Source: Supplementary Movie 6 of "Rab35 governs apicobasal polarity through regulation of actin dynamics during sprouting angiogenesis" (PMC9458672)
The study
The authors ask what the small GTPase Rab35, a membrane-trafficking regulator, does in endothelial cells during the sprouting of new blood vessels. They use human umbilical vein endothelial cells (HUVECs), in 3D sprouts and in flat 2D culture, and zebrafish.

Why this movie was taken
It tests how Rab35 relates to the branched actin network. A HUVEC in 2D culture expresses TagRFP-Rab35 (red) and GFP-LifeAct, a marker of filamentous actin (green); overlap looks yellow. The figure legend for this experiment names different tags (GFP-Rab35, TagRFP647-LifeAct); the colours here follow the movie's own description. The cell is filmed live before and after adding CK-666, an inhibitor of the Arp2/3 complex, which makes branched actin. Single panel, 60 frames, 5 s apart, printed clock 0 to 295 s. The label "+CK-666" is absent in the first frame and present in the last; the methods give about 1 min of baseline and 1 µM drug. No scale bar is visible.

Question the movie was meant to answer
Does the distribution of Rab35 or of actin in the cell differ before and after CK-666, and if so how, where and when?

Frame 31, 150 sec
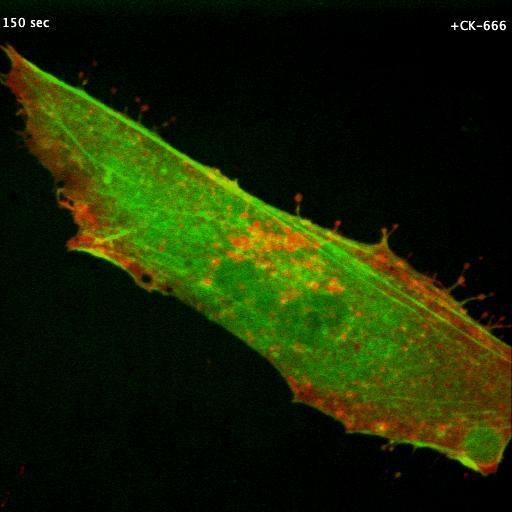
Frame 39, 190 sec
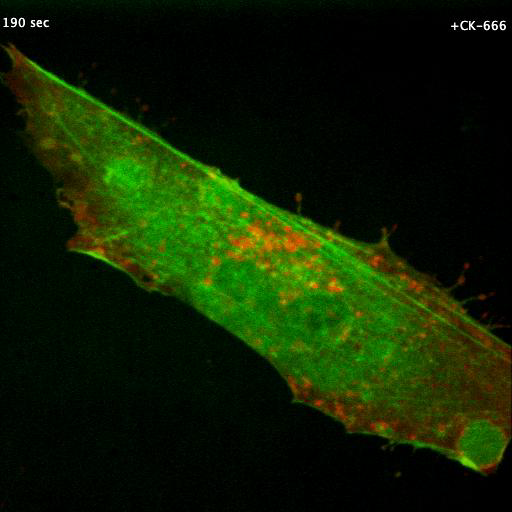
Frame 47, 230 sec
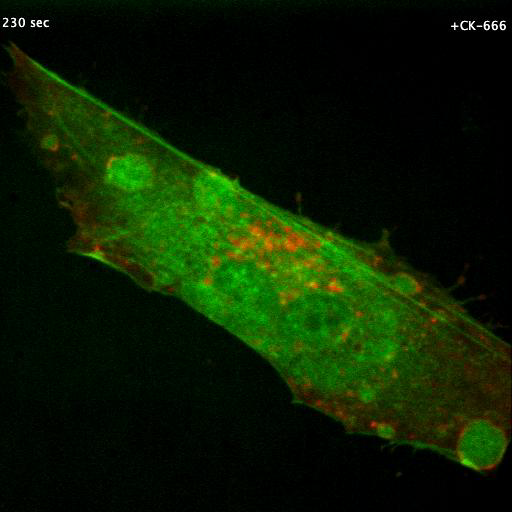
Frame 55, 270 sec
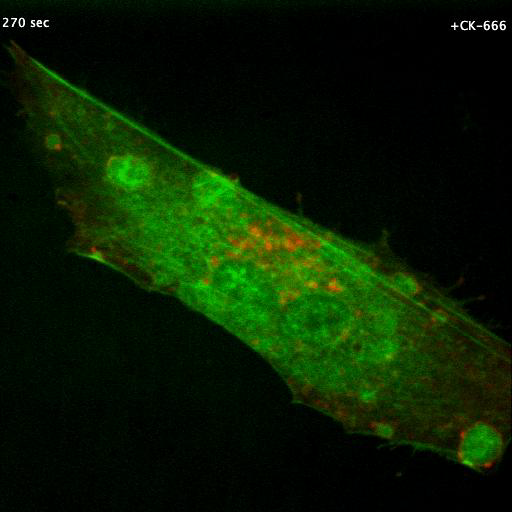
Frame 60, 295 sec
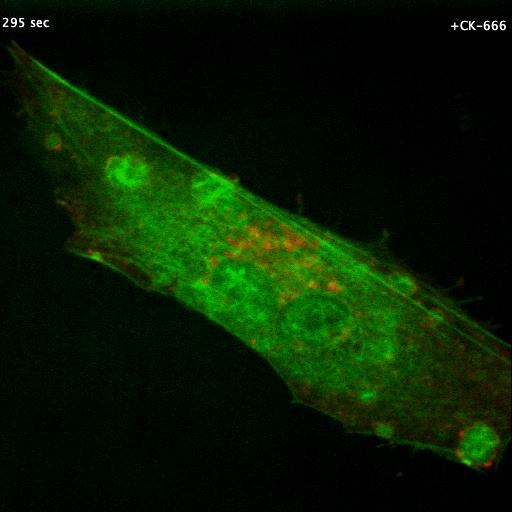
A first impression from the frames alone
Separate domes all reorganise LifeAct late, but into different shapes: clumps, bars, mesh and a single short rod. Seen: within about the last minute several unconnected domes change from diffuse fill to concentrated LifeAct. The interior one gathers clumps toward one side, the edge-bundle one makes bars, the corner one a coarse mesh. A small round body near the concave margin, which the notes do not follow, becomes one short bright rod by about 275 s. Marginal lobes do not return. Inference: linear-actin nucleators or myosin may organise filaments inside blebs while Arp2/3 is blocked, with dome size perhaps limiting the architecture. Near-simultaneous change could also be focus drift.

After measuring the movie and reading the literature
Actin in round cell bulges re-forms unevenly
In one blood-vessel cell given a drug that blocks branched actin, seven round bulges filled with actin marker, and in five of them the marker then gathered into bars, clumps, a mesh, an arc or a short streak, at different times, most of the five shrinking in the image as it did so.

This rests on one cell. No z-stack, myosin or formin image, free-GFP control or 2D vehicle control exists, so the cause is untested, and my checks did not establish stable focus.

After CK-666 the cell loses its ruffles, and round bulges appear filled evenly with LifeAct. The first reader saw all of them reorganise late and together into different shapes. With local scaling, five of seven do change: the interior dome makes a branched figure, the edge dome bars, the corner dome a mesh, a small body a streak, and an unlisted dome an arc. Their texture gain exceeds nearly all random regions of the same cell, for the corner and upper-right domes only when counted from 230 s.

Four points go against the original wording. One body does not change and another is ambiguous. Onsets differ, about 210-215 s in three and 250 s in two. Outlines shrink in four of seven but one grows. Summed LifeAct falls in the three domes measured, so concentration explains part of the brightening.

Rab35 suggests what the bodies are. It forms a ring around the corner and interior domes; the corner ring moves inward and gains bright spots. A membrane-rimmed pocket that fills, assembles actin and shrinks fits a bleb. The nearest opened paper shows blebs rebuilding actin before retracting, faster in induced blebs with Arp2/3 inhibited and with mDia1 still present. Arp2/3 loss also promotes blebbing in T cells and epithelial cells. Linear nucleators or myosin are thus plausible, not shown. The proposed size rule fails among the small bodies.

Focus change is the main rival, about 30%. A rising plane could shrink a section and reveal its cap; nuclei become clearer, and edge-spike contrast fell about a fifth in one measure though little in another. Differing onsets and opposite size changes argue against it. The domes also appear across a break with a field shift, so handling or medium may have caused them.

Fig. 6c shows this cell at +30 s with two unremarked domes; the later actin is not shown, and I found no mention of it in the text passages. Supplementary Fig. 10D-E shows no domes I could see. Movie 7, the only fair test of five movies opened, has none, only a late central LifeAct patch. What remains is an unreported detail, best read as a new case of known bleb behaviour.

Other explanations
1. Slow focus change through fixed structures (about 30%, raised from my first draft). For: would shrink a section and reveal cap cortex; spike contrast fell about 21% over 230-295 s in one measure; nuclear outlines become clearer and the nucleus/ring ratio slides 1.107 to 1.044; perinuclear texture rises too (one control x1.37). Against: onsets differ by 35-40 s, two bodies keep near-constant area, one grows while others shrink, whole-cell sharpness is flat to slightly rising after 230 s. Needs a z-stack.

2. Handling, medium or osmotic effect as origin of the domes (about 40%, can be true together with the best reading). For: domes appear across the frame 30-31 break with a field shift; no 2D vehicle control; absent in Movie 7 and at +30 s in the Rab11a CK-666 cell. Also the dose is uncertain: methods 1 uM as given to me, supplement table 'working concentration' 40 mM, possibly a stock. Against: ruffle actin is lost, as expected of the drug.

3. Concentration of soluble probe alone (about 10%). For: summed green falls in three domes. Against: does not make bars, mesh or an uncorrelated pattern.

4. LifeAct bundling, or cytoplasm pooled in folds of a collapsed lamella (about 15%). Untestable here.

5. Noise, bleaching, compression (below 3%). Against: late patterns stable, r 0.87-0.99.

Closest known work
Nearest, opened: PMC4110400. Blebs reassemble F-actin then retract; mDia1 and Arp2/3 are the main nucleators; with CK666 mDia1 remains and assembly in induced blebs is about 2-fold faster. Same: actin assembly in blebs with Arp2/3 inhibited. Different, what is left: endothelial cell, Rab35-rimmed domes, uneven forms (bars, mesh, streak) and differing onsets, in one cell.

PMC7028084 (opened): Arp3-knockdown T cells bleb; LifeAct enters about 1 s after membrane; expansion about 19 s, retraction about 32 s. Different: much faster, about 3 um, T cells.

PMC4072770 (opened): Arp2/3 inhibition increases blebbing and weakens cortex-membrane coupling in MCF10A. Different: actin inside blebs not followed in the passages read.

Not opened, seen only in search results: PMC7603353, endothelial blebbing with Marcksl1; PMC4632591, model of bleb retraction by a reforming cortex.

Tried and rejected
Rejected: noise/compression; a late whole-field jump (which caught the real break at 30-31); saturation; 'all domes' and 'near-simultaneous'; size rule. Failed tests, not used as support: spike width in a check (constant value, uninformative) and FWHM in a check (negative values, spike at window edge); top-bundle sharpness (bundle itself fades). First high-gain crops saturated and hid the pattern; re-plotted in a check. Weak: edge and upper-right outlines.

